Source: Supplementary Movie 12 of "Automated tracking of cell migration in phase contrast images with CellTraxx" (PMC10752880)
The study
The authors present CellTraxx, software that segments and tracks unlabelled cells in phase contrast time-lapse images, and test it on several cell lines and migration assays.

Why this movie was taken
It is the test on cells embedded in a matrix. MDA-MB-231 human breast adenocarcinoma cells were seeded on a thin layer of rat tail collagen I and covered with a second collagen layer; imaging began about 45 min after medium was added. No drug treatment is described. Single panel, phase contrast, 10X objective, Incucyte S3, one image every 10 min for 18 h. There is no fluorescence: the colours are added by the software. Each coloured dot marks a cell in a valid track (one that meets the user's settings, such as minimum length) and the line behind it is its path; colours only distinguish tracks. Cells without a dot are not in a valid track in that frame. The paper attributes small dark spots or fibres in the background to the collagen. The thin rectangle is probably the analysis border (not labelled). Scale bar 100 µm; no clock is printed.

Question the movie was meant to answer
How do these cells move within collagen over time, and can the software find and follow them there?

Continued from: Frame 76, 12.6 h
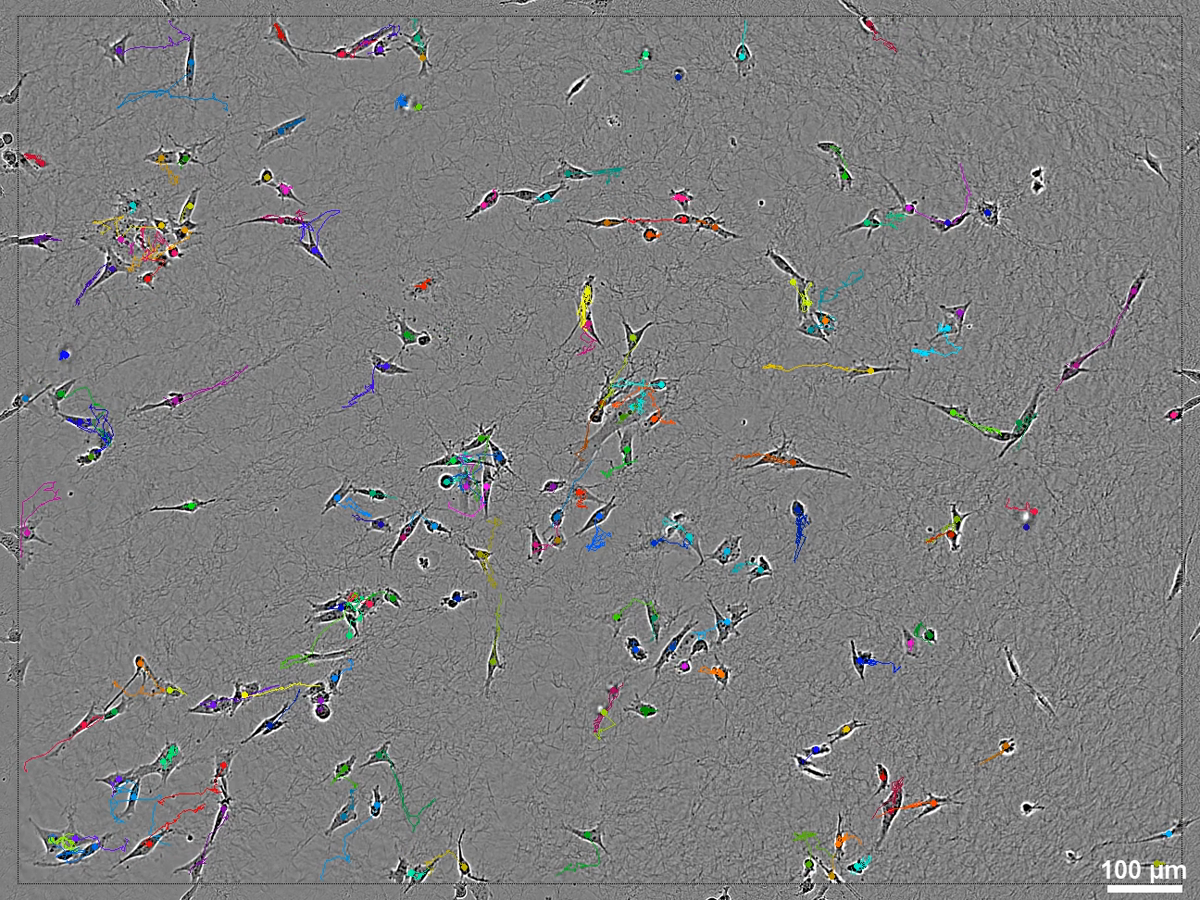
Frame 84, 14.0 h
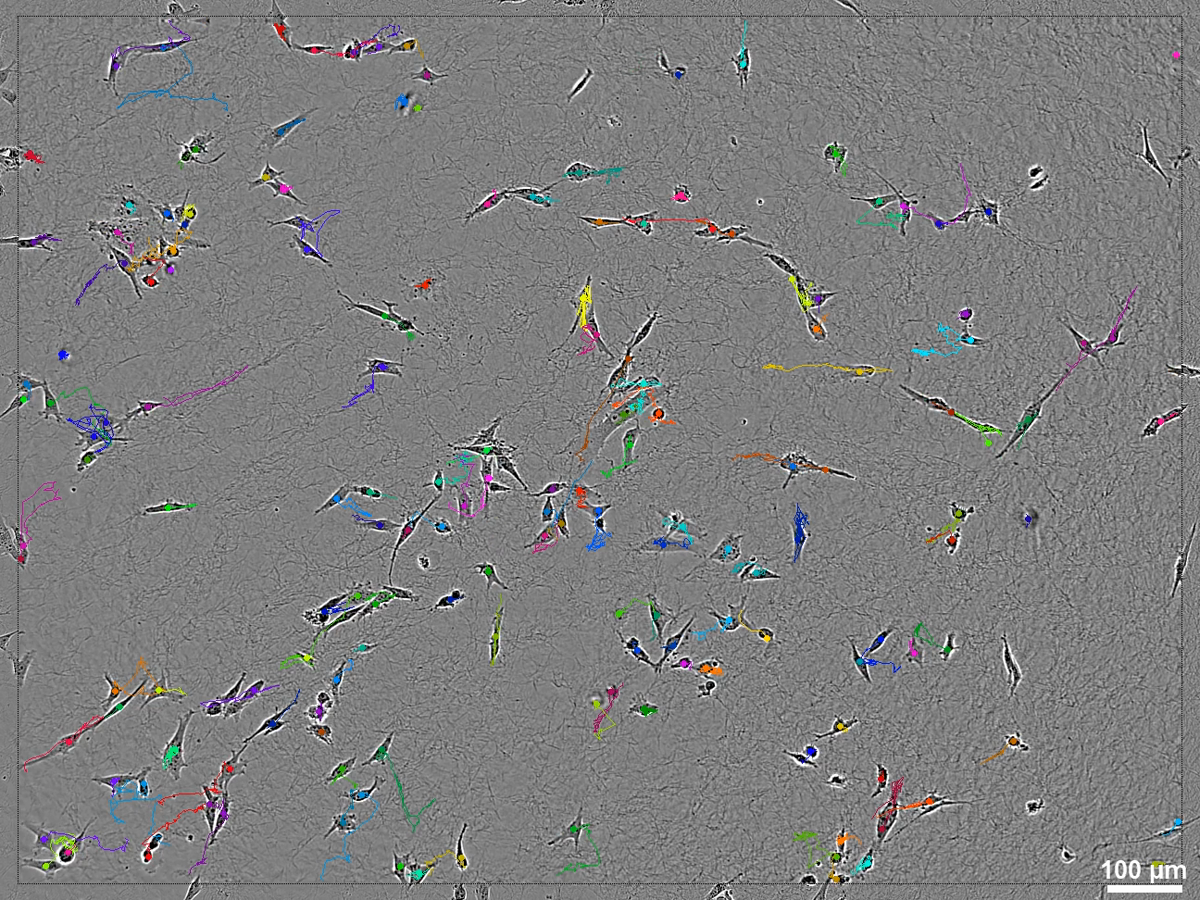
Reversal along fixed axes now dominates crawling, so neither speed nor direction is a lasting property of a cell. The steady runner right of centre edges forward, then after 13.5 h backs up about 40 µm over its own route, probably because its rear protrusion takes over while the fibres still constrain it to one line. The left-hand strand runner, having retraced its whole outward run, passes its starting point, gains about 40 µm in this reverse direction and touches the cluster it had left. Below the central group, the two daughters stop separating at roughly 145 µm near 13.0 h and turn back, closing to about 90 µm. On the far right, one cell travels roughly 70 µm toward its neighbour along their shared axis.

Mitosis continues. A spindle below the central group is spherical by 13.1 h and two bodies by 13.6 h, and a lower-left cell is a sphere by 13.1 h and paired by 13.8 h, so the rounded phase lasts only about half an hour or slightly more. An upper-right cell has just rounded but remains undivided. By contrast, the long spindle right of centre separates into two cells without rounding, so they probably overlapped.

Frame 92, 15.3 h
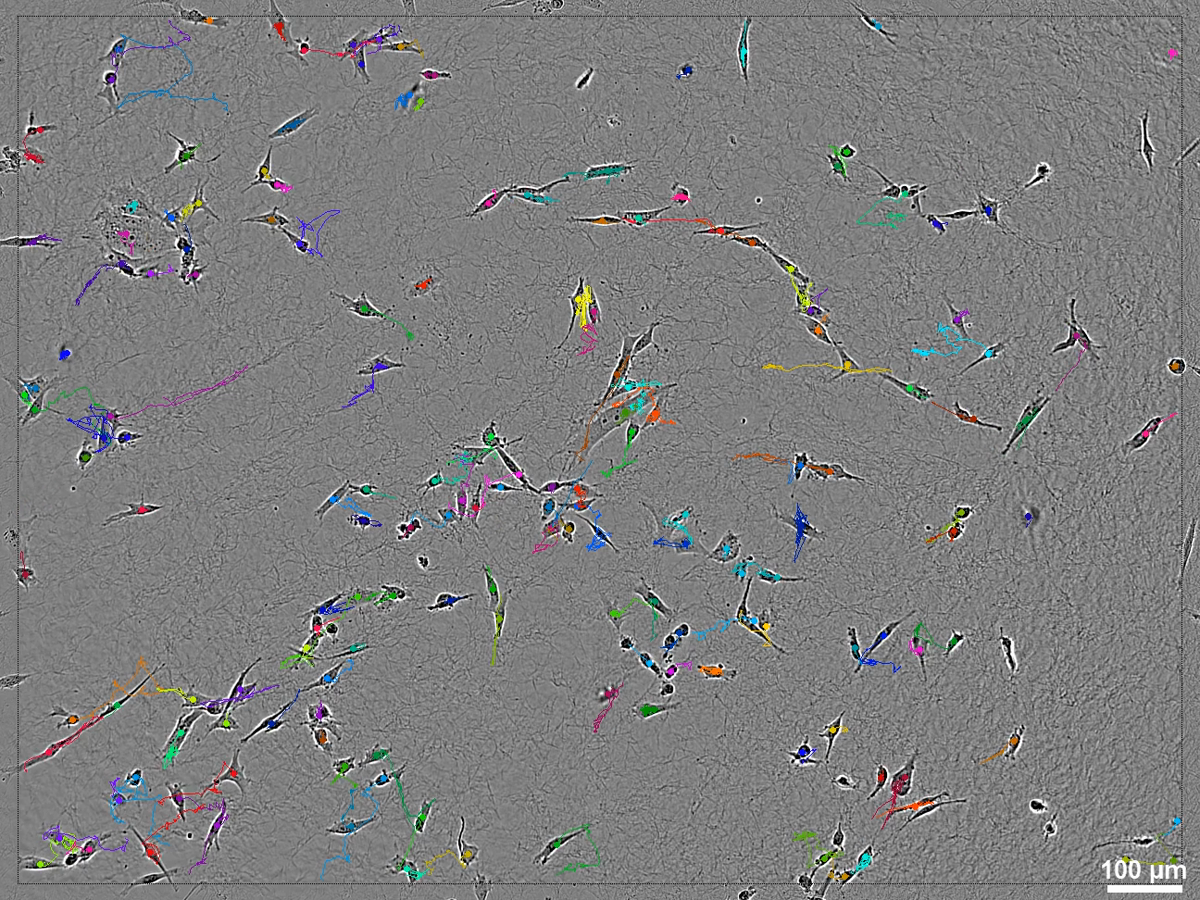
Mitotic rounding now shows how quickly a cell can abandon its grip on collagen. Left of the central group, a spindle keeps long processes until 14.5 h, withdraws them by 14.6 h, is a smooth sphere by 14.8 h and turns irregular and lobed by 15.1 h. Losing adhesion while the cortex stiffens probably drives this; the lobes may be forming daughters, but separation is not yet clear. A cell in the lower-left strand is two round bodies by 15.1 h, supporting mitosis there, although crowding limits this. The upper-right cell that was round at 14.0 h instead respreads as a single cell by about 14.6 h, so it rounded without dividing. A far-right border spindle has also rounded, still undivided.

Between divisions, crawling stays mostly axial. The left-hand strand runner moves another 50 µm away from its strand into the cluster it originally left. Below the central group, the two daughters come back to meet end to end, about 40 µm apart, as the upper one elongates into their shared line. The steady runner backs up only slightly more, but sends a process sideways off its line to touch a chain of neighbouring cells, its first clear sign of leaving that axis.

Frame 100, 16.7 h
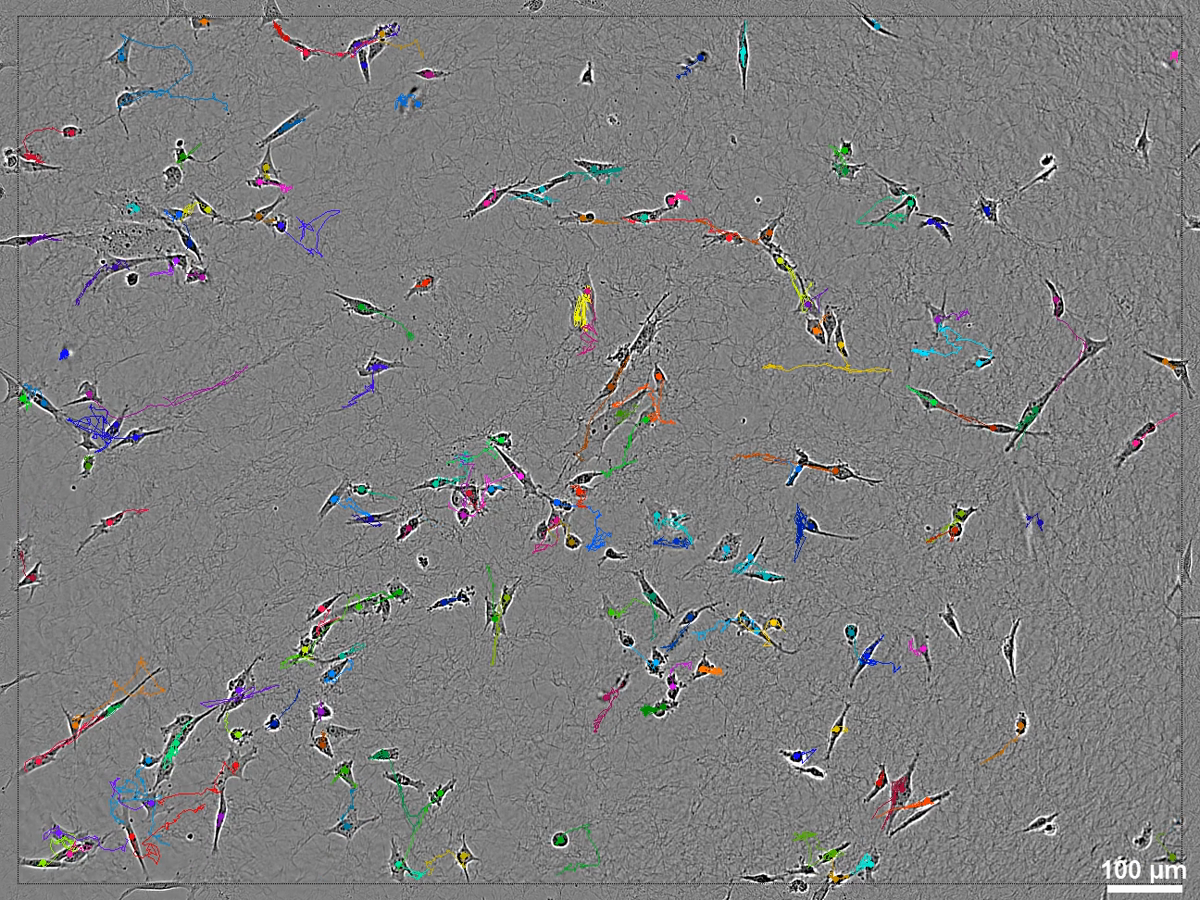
Attachment to collagen is being lost and rebuilt in different cells at once. The two round bodies in the lower-left strand elongate from about 16.0 h, so these probable daughters regain polarity within roughly an hour, presumably by reforming integrin adhesions. Two round cells below and right of the central group, just split from one sphere, also stretch out end to end into a long double spindle. Meanwhile, a lower-centre spindle withdraws its processes after 16.1 h and is a sphere by 16.7 h, probably entering mitosis. A spindle at the central group's lower edge rounds by 15.8 h, but is comma-shaped and undivided at 16.7 h, so rounding there remains unexplained. The far-right border sphere has respread; two daughters are not clearly resolved.

Crawling axes also rearrange. The steady runner leaves the line it had used for hours: its side process takes over and it turns almost at right angles, moving about 30 µm to lie beside the neighbouring chain. Contact with those cells or the collagen between them probably redirects it. Below the central group, the reunited daughters slide past each other, overlap by 16.0 h and exchange places, so contact does not block movement. Right of centre, another chain opens as one member crawls about 30 µm to the neighbouring large spindle.

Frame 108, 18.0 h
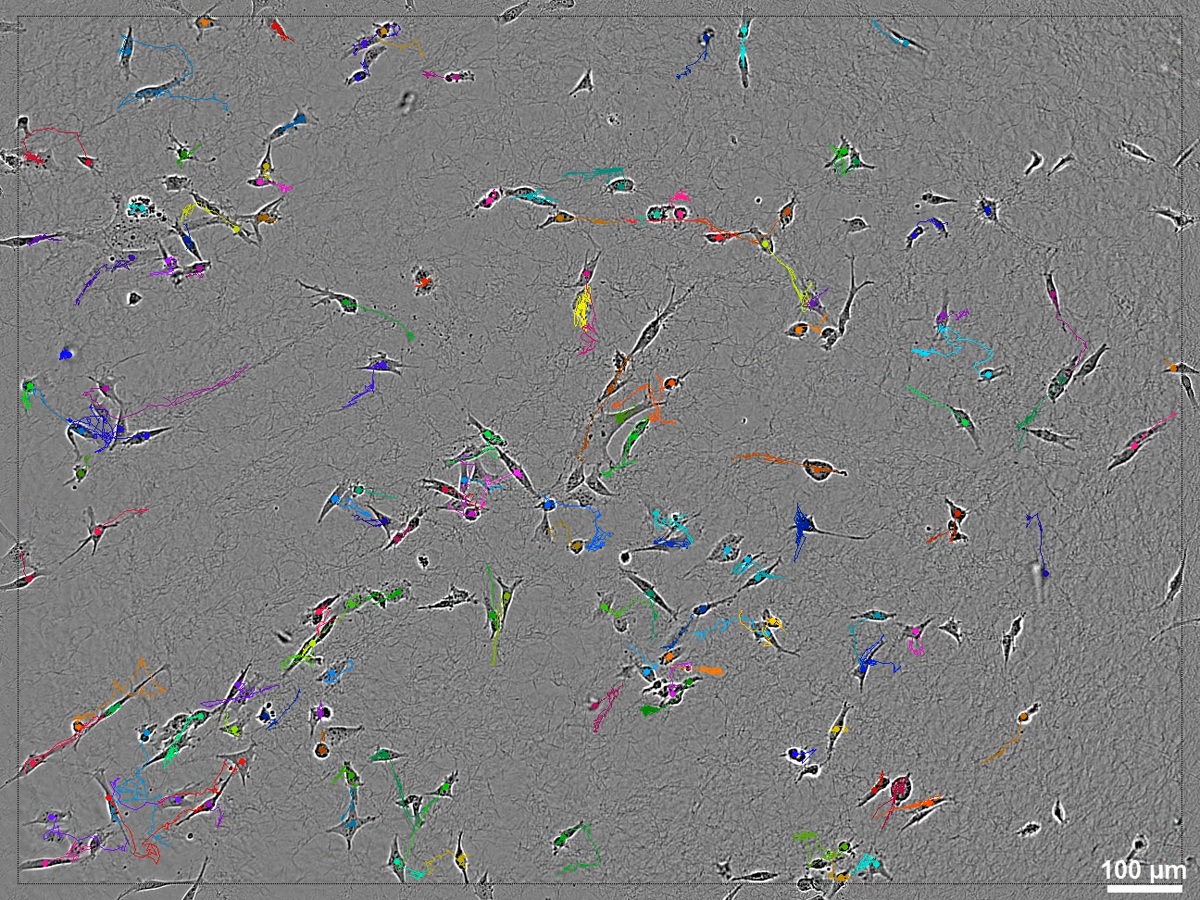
Division and repolarisation continue to the end, without the population settling into collective movement. At the top, right of centre, a spindle is a sphere by 17.2 h and two bodies by 17.5 h, and these bodies then elongate along the mother's original axis. Surviving adhesions or aligned collagen could preserve that direction. The lower-centre sphere is paired by 17.3 h and its products are spreading at 18.0 h, supporting mitosis. A large, nearly stationary stellate cell right of centre withdraws its long processes abruptly after 17.5 h, and another large stellate cell at lower right is almost spherical by 17.8 h; both may be entering mitosis, but neither has divided. The round cell below the central group remains undivided.

Interphase cells still follow local guides: beside the flat central cell, a compact cell draws out into a curved spindle along its edge, and the former steady runner stays with the chain it joined, off its old line. Over 18 h, individual cells crawl intermittently, often reverse and mostly stay local, probably because collagen limits their available routes.

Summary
MDA-MB-231 cells between collagen layers alternate between gripping the matrix, crawling and dividing. At 0 h, many cells are compact while others have processes among the fibres. By 2.4 h, more have become spindles, probably as integrin adhesions mature and actomyosin pulling aligns along one axis. Crawling then comes in bursts: one upper-left cell moves nearly 100 µm by 4.7 h, but goes back about 50 µm by 6.9 h. The left-hand strand runner goes out, turns near 6 h, retraces its whole run and by 15.3 h has joined the cluster it first left. The steady runner right of centre advances until about 13.5 h, backs up, then turns off its line to join a neighbouring chain. Most cells stay local.

Mitosis interrupts crawling throughout. Cells withdraw their processes, round up for roughly half an hour to an hour, form daughters and respread; some round cells respread undivided or remain unexplained. By 18.0 h the cells cover about one and a half times their initial area and several lie end to end, but they keep reversing and sliding past one another. The movie shows individual migration, probably guided by collagen, rather than a collective advance.

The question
The movie answers the question partly. Cells move individually, unevenly and intermittently, often back and forth along one axis. In the study's own film of the same line without visible collagen fibres, tracked cells covered about twice the distance per hour (median near 14 against 7 µm/h over the first 10 h) and made near-complete reversals less often (about 18% against 29% of turns over successive 1.5 h steps). That fits confinement to fibre tracks, and backtracking has been measured in these cells in other collagen gels (PMC6853323). The two films differ in cell density and culture, however, and movement in depth is invisible.

The software finds and follows many cells, including spindles and round cells. It also leaves clear cells unmarked, marks blurred, nearly still objects in the upper left, and swaps identity at the left edge near 5.6 h, when one track jumps across empty gel to another cell. Clusters and divisions make identity uncertain, and accuracy needs manual tracks.

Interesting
First, some large cells divide abnormally. A central sphere shows a three-armed figure at 0.7–1.0 h and splits into three bodies by 1.3 h, and a large right-hand sphere forms three lobes by 0.8 h. Extra centrosomes or polyploidy could cause this. Confidence is high that the central cell split three ways, lower for the right-hand one and for the cause; labelled histones and tubulin would reveal chromosome number and spindle poles.

Second, daughters inherit a shared line. At the top, right of centre (17.2–18.0 h), they elongate along the mother's axis. Below the central group, sisters born at 7.4 h crawl about 145 µm apart along one line by 13.0 h, then return, meet and exchange places by 16.7 h. Retained adhesions or aligned fibres could carry this memory; in other cells, retraction fibres preserve the interphase shape through mitosis (PMC7614879). The behaviour is clear, its cause and frequency are not. Reflection imaging of collagen, or laser cutting of fibres during mitosis, could separate these explanations.

Third, cells in the upper centre form an end-to-end line by 14.0 h, still largely present at 18.0 h, and the steady runner abandons its own axis to join it. Traction may align collagen between neighbours and so draw cells along shared tracks. Confidence is moderate for the line and low for the mechanism, since chance encounters and division could contribute. Fibre imaging, myosin inhibition with blebbistatin and comparison with randomised cell positions would test it.

